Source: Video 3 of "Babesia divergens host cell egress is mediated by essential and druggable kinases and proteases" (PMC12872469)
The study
The authors examine how Babesia divergens, a single-celled parasite growing in human red blood cells, leaves its host cell and invades another, using live microscopy, drugs, transcriptomics and gene knockdown.

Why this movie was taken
It tests how parasites respond when the red blood cell is opened with saponin (0.0075%) in defined buffers. Left panel: EC, extracellular-like buffer (5 mM K+, 140 mM Na+). Right panel: IC, intracellular-like buffer (140 mM K+, 5 mM Na+). Both are labelled as lacking calcium; the comparison condition has 2 mM calcium. Live grey-scale microscopy at 37 °C with no fluorescent marker visible; 4 frames per second, printed clock 0 to 33 s. The left panel is black by the last frame. No scale bar. Whether 8-Br-cGMP, an egress inducer used in other movies, was present is unsure; the caption names only saponin.

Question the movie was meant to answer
What do the parasites do once the host cell is permeabilized, and does it differ between the two buffers?

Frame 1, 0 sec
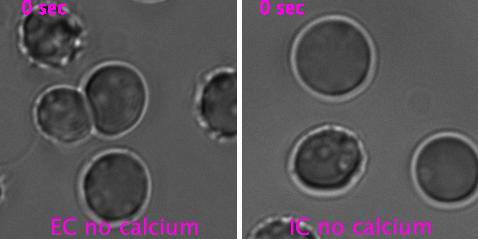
Human red blood cells are the hosts here, and some hold Babesia divergens parasites lying within the haemoglobin-filled cytosol. Babesia is known to lose its surrounding vacuole membrane soon after invasion, so only the red cell membrane separates it from the medium. That membrane normally keeps the parasite in a high-K+, low-Na+, very low-calcium setting. In related parasites, cGMP and calcium signalling trigger secretion and motility for egress. Saponin binds cholesterol and opens the host membrane, probably sparing the cholesterol-poorer parasite membrane at this dose. The experiment can then ask whether parasites react to the ionic shift (EC) or to losing an intact host even when K+ stays high (IC), without added calcium.

At 0 s the host cells still appear closed: their interiors are darker than the medium and their rims sharp, as expected if haemoglobin is retained. In IC, the central, slightly distorted cell contains several rounded bodies that are probably parasites, while the smooth cell above it looks uninfected. In EC, the paired cells and the one below them hold fainter rounded bodies, probably parasites too. Spiky neighbours are crenated, which shows membrane stress but not necessarily infection. No parasite is visibly escaping yet; a still frame cannot show whether any are moving.

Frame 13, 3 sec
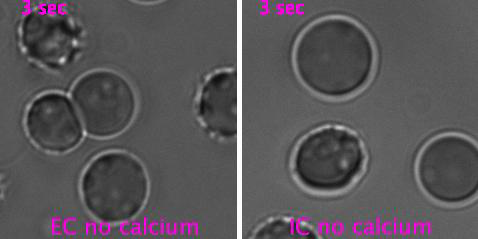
Saponin is probably beginning to open the first host cell in EC. Over these 3 s the larger red cell of the touching pair rounds up, bulging further against its neighbour. In the last fraction of a second its dark inner edge fades and its interior pales toward the medium. Rounding followed by paling fits membrane pores that let in ions and water, so the cell swells and haemoglobin then starts to leak. A focus change as the pair shifts could contribute, so the next seconds must confirm the loss. The smaller partner also rounds and its bumpy rim smooths, but it stays dark, so it probably still holds its haemoglobin.

The probable parasites remain inside both cells. In IC the host cells stay dark and sharply bounded. Small bodies in the distorted cell change position or clarity, which could be parasite movement or the cell tilting. Without clear lysis in IC, the buffers cannot yet be compared.

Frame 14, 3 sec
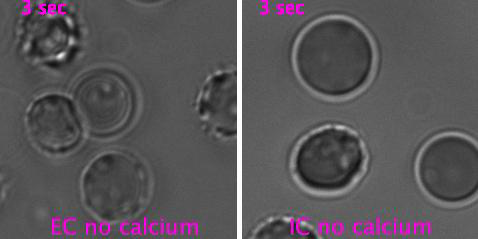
The host cells in EC cannot yet be called lysed. Within a fraction of a second, every red cell there changes contrast together: the larger cell of the pair gains concentric rings, its partner and the cell below lose their crisp rims, and even the crenated cells blur. Saponin usually opens red cells one by one, as each membrane accumulates enough damage, so this simultaneous change is better explained by a focus shift, perhaps from fluid movement. That weakens my earlier reading of the larger cell's paling as the start of haemoglobin leakage; its rounding could still reflect swelling.

The pair stays joined at nearly unchanged size, so neither cell has visibly burst or collapsed. Rounded bodies, probably parasites, remain inside the larger cell, and none is seen escaping. The IC cells stay dark and sharply bounded, consistent with retained haemoglobin. Neither buffer has yet revealed a parasite response to permeabilization.

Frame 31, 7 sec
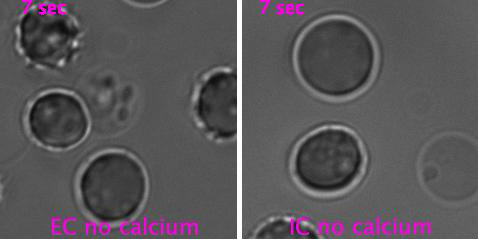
Saponin has now opened a host cell in each buffer. In EC, the larger cell of the pair fades to a thin ghost while its neighbours regain dark interiors and crisp rims, so focus alone cannot explain its paling. This supports my first reading that its haemoglobin loss began near 3 s. In IC, the cell at the field edge pales progressively from about 4 s, while the other two keep their haemoglobin. Such cell-by-cell timing fits each membrane accumulating enough damage separately.

Both ghosts keep roughly their original size, so haemoglobin probably leaked through pores without the membrane fragmenting. The EC ghost reveals several compact bodies, almost certainly parasites, and the IC ghost one small body near its rim, probably a parasite. The EC bodies rearrange over 1–2 s, then change little; outflow, refocusing or motility could explain this. None has left its ghost, so opening the host has not yet produced visible escape from these cells in either buffer.

A free body of parasite size also crosses the EC medium from about 3 to 5 s, covering roughly 0.6 red-cell diameters per second on a fairly straight path. It comes from outside the field and passes the infected cells, so it could be a motile parasite released elsewhere or a particle carried by flow.

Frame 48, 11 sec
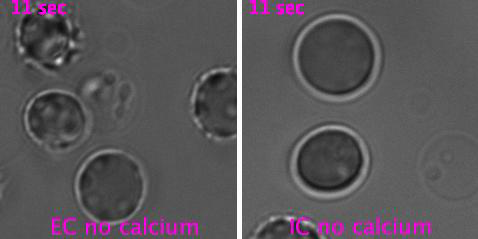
One parasite inside the EC ghost is probably now moving under its own power. After a focus shift near 9 s alters every EC cell at once, the focus holds steady, yet the bright body keeps changing: it stretches into an arc, then becomes compact again beside the upper body by 11 s. The two bodies on the far side of the same ghost barely shift, which argues against bulk flow, although tumbling or Brownian drift remains possible. If it is motility, it begins without added calcium, perhaps using the parasite's internal calcium stores. It has not left the ghost, whose faint outline persists.

In IC, the ghost has faded further, so its haemoglobin is nearly gone, and a second small body, probably another parasite, is now discernible. Both bodies stay roughly in place; their brief fading looks like focus. The distorted IC cell rounds up but stays dark, perhaps swelling before lysis. With one ghost per buffer, this difference is only suggestive.

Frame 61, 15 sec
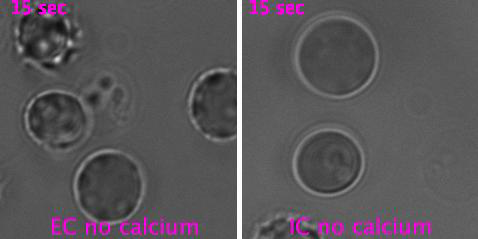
A parasite in EC has very probably escaped its host ghost. The restless bright body can be followed without a break from about 12.8 to 13.5 s: it leaves the ghost, where a dark body stays behind, reaches the edge of the crenated neighbour roughly half a red-cell diameter away, and is then lost from view. That unbroken path from inside the ghost makes a free parasite passing above unlikely. My earlier "single" bright body was therefore probably one parasite lying over another.

Its average speed, about half a red-cell diameter per second, is close to the roughly 3 µm/s reported for free Babesia divergens merozoites (PMC6148197), so active motility fits. It is not proven: the free body that crossed EC at 3–5 s moved in nearly the same direction at similar speed, so flow may have carried the parasite once it was outside. The other parasites barely shift, but the ghost membrane could shelter them from such flow.

If the movement was active, it needed no added calcium, so internal stores could be enough. The ghost outline persists with two compact bodies and the far-side pair inside, so the parasites do not all respond together. Whether the escapee attached to or entered the crenated cell is not visible.

In IC, the ghost's parasites show no escape, and their final fading comes with a panel-wide focus shift. That shift also prevents calling the infected cell lysed, although it keeps rounding up.

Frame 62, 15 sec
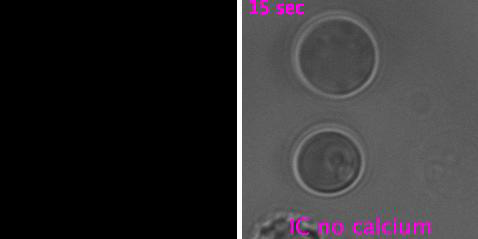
The infected cell in IC has not lysed: its interior is still clearly darker than the medium and its rim is sharply bounded, so it keeps most of its haemoglobin, and the contrast change I could not interpret a moment ago was mainly focus. It is now almost circular, consistent with swelling as saponin damage lets in ions and water, though its membrane still holds back haemoglobin. The parasites stay grouped on one side of this cell. Their edges change slightly, but the smooth neighbour's rim changes too, so this small difference is not evidence of motility. The IC ghost still shows only faint traces of its contents, and no parasite is seen leaving it.

The EC recording ends here, so neither the escapee's fate nor that of the parasites left in its ghost can be followed. From now on only IC can be observed, and later events there will have no EC counterpart at the same time.

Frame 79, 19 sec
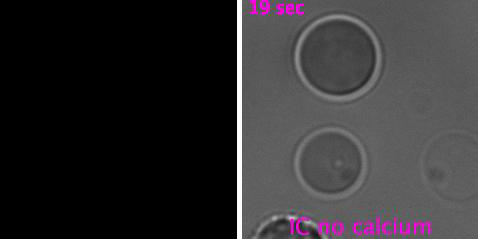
The infected cell in IC now starts to lyse. Until about 18 s its interior matches the smooth neighbour's, then within about a second it pales toward the medium. The neighbour stays dark and focus shifts affect both cells, so this selective paling is real haemoglobin loss. The cell stays round at nearly the same size, so haemoglobin is probably leaking through saponin pores after the swelling suggested earlier, rather than through a burst membrane. Both IC cells opened so far appear infected, so infection might make the membrane more vulnerable, but two cells cannot establish that.

The parasites remain inside on the same side of the cell. A pale area near the rim gives way to a dark body beside a small bright spot, which probably reflects haemoglobin loss and focus rather than movement. In the older ghost, a compact parasite is clear again near the rim, so its earlier fading was not escape. About 12 s after that host opened, it shows no clear motility. Its fainter companion has not been resolved since about 16 s, when focus was shifting; it may lie out of focus or behind the other, and no exit is seen.

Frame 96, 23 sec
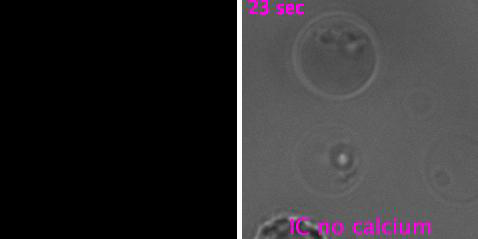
The host red cell I took as infected in IC has now lost most of its haemoglobin: by about 21 s it is a pale ghost of nearly unchanged size, confirming the lysis that began near 19 s. The larger cell above it follows. Its rim thins near 20 s, but an equal change came with the earlier focus shift at 15 s; its interior pales beyond any focus effect only from about 21–22 s and is still darker than the medium at 23 s. As it clears, several compact bodies emerge near its far edge, with none seen arriving from outside. They are probably parasites that haemoglobin or focus had hidden, so this smooth cell that looked uninfected at the start probably was not. All three IC cells opened so far therefore appear infected, still too few to show that infection speeds lysis.

In the newer ghost, the bright parasite changes shape and the dark body beside it gives way to a thin, wavy outline within the last half second. The rest of the panel keeps its focus at that moment, so the body itself probably turned or changed depth, by early motility or by passive tumbling. The oldest ghost's parasite shifts only slightly, along with its host. No parasite is seen leaving a host in IC.

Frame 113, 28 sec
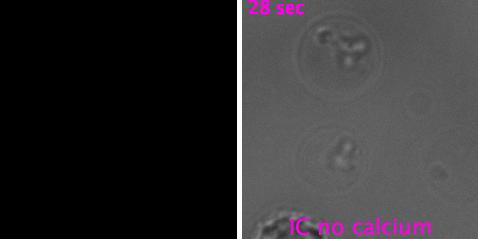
The parasites in IC now rearrange inside their host ghosts, but none is seen leaving. The upper red cell keeps losing haemoglobin and is nearly a ghost by 28 s, still at its original size, so slow leakage through saponin pores remains the best explanation. Its parasites resolve into a separate body near the rim and a cluster of at least three whose members shift over 1–2 s. Focus stays nearly steady apart from a small change near 25 s, so the altered spacing within the cluster is real movement, either weak motility or passive tumbling as the haemoglobin thins.

In the ghost below, a second body appears beside the bright one by 24 s and swings slightly around it until about 26 s; the pair then stays put. My single "bright parasite" was therefore probably two bodies overlapping, perhaps daughters of one division. The oldest ghost's parasite fades and returns through small changes in its depth or in focus but remains inside, some 20 s after opening. The EC parasite left sooner after lysis, so IC may favour retention, though so few cells cannot establish it.

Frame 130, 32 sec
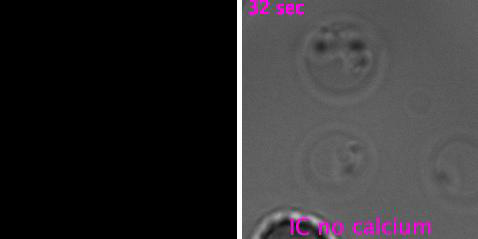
The parasites in the upper IC ghost keep rearranging but remain inside an otherwise empty host. Two compact bodies lie almost touching at 29 s and separate only slightly until about 31.5 s; they then move apart quickly, to about twice their first spacing by 32 s. Toward the far rim, two further bodies are resolved at about 30 s and then overlap as one that changes shape and contrast. The ghost therefore still holds the four bodies counted as its haemoglobin cleared, so none has left. Focus shifts several times, bringing bodies at different depths into view, so identities are not secure. Even so, the changing spacing suggests real displacement, either weak motility or diffusion in the freely mixing ghost.

The two parasites in the ghost below hold their side; their bright-to-dark change is focus. The oldest ghost's parasite still sits near the rim about 25 s after opening. All three ghosts keep round outlines, so the permeabilized membrane has not fragmented and may still confine them. The cell at the lower edge stays dark, so saponin has not yet emptied it.

Opening the host has thus produced no visible escape in IC, against one probable escape in EC. That hints that low K+ or high Na+ promotes departure, but so few cells, and EC's early end, leave it unproven.

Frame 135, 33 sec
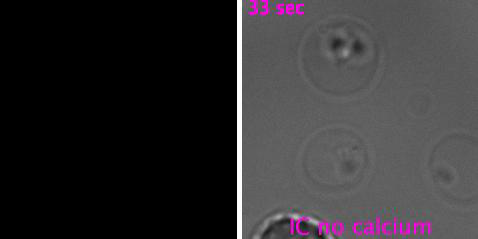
The parasites in the upper IC ghost end the recording still moving but still confined. The third body closes on its nearer neighbour within about a quarter of a second. The parasite on the opposite side then moves steadily toward them, covering roughly a fifth of the host's diameter in about a second. The widening I described earlier has therefore reversed, so it was not a lasting separation. Parasites in the other two ghosts hardly shift, which argues against panel-wide flow, and a focus change near the end sharpens all the rims but cannot explain the approach that began before it.

The step is real, but it does not reveal a motor. In a red cell 7–8 µm wide it is about 1.5 µm, and a body of this size would diffuse roughly 1 µm in a second in watery buffer at 37 °C. Its steady heading leaves weak motility possible, yet diffusion or local flow within the emptied ghost fits too, and the still parasites in the other ghosts may simply be held at the membrane.

High K+ without added calcium has therefore produced neither proven motility nor a visible exit by the end. All three ghost outlines persist, and the lower-edge cell stays unlysed.

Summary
Babesia divergens grows inside a red cell whose membrane is thought to keep it in high K+, low Na+ and very low calcium. Saponin opens that membrane, probably by binding cholesterol and forming pores. Hosts opened one at a time: in EC, one began paling near 3 s and was a ghost by 7 s; in IC, hosts began paling at about 4, 18–19 and 21–22 s. Each lost its haemoglobin at nearly constant size and kept a faint round outline, so the membranes leaked rather than fragmented.

In the EC ghost, one parasite shifted at 8–11 s while others barely moved, and one very probably left at about 13 s, at about half a red-cell diameter per second; its fate is unknown. EC ends near 15 s. In IC, one parasite stayed in the oldest ghost for almost 30 s, though a fainter companion was lost from view near 16 s. Bodies in the upper ghost rearranged from 23 s, and all four were still inside at 30 s; their movement could be weak motility or diffusion. No exit was seen in IC. The lower-edge cell stayed unlysed.

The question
The movie answers this partly. After permeabilization most parasites stay in the ghost, and one very probably escapes in EC without added calcium. The 7 s frame shows an opened host in each buffer with parasites still inside. The escape rests on frames at 12–13 s, not reshown here. The 23 and 33 s frames show three IC ghosts still holding parasites. Retention alone is not unusual: roughly 28–36% of parasites in paired and tetrad stages stay behind in ordinary egress (PMC6148197).

The result hints that EC favours escape, which would fit Toxoplasma, where high K+ suppresses secretion and motility (PMC4223073). But one EC ghost against three in IC cannot establish it, and a free body crossing EC at 3–5 s in a similar direction means flow could have helped carry the escapee. In the companion movie labelled plus calcium, a parasite leaves an IC ghost within about 2 s of host paling, so high K+ alone does not hold parasites and calcium may matter more. That label also supports a swap of the two files. EC stops early, focus shifts, contaminating calcium is unmeasured, and 8-Br-cGMP is uncertain.

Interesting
1. Host cells may pass ions before haemoglobin. The distorted IC cell rounds between 7 and 15 s, then pales from 18–19 s, suggesting small leaks and osmotic swelling first. Parasites could then sense the new ions before visible lysis. I am moderately sure of the order, less of the cause. Host-loaded Na+ or K+ dyes and osmotic protectants would test it.

2. Parasites sharing one ghost behave differently: in EC, one very probably leaves while the far-side pair barely shifts. They may differ in maturity, internal calcium or attachment to the membrane. Confidence is moderate for the difference and low for the cause. Calcium and stage reporters would test it, and a motility inhibitor such as cytochalasin D would separate motility from diffusion and flow.

3. All four opened hosts appear infected, so infection might sensitize the membrane to saponin, perhaps through altered cholesterol. Confidence is low, since other probably infected cells stayed closed. Timing lysis in mixed, DNA-stained infected and uninfected cells would test it.

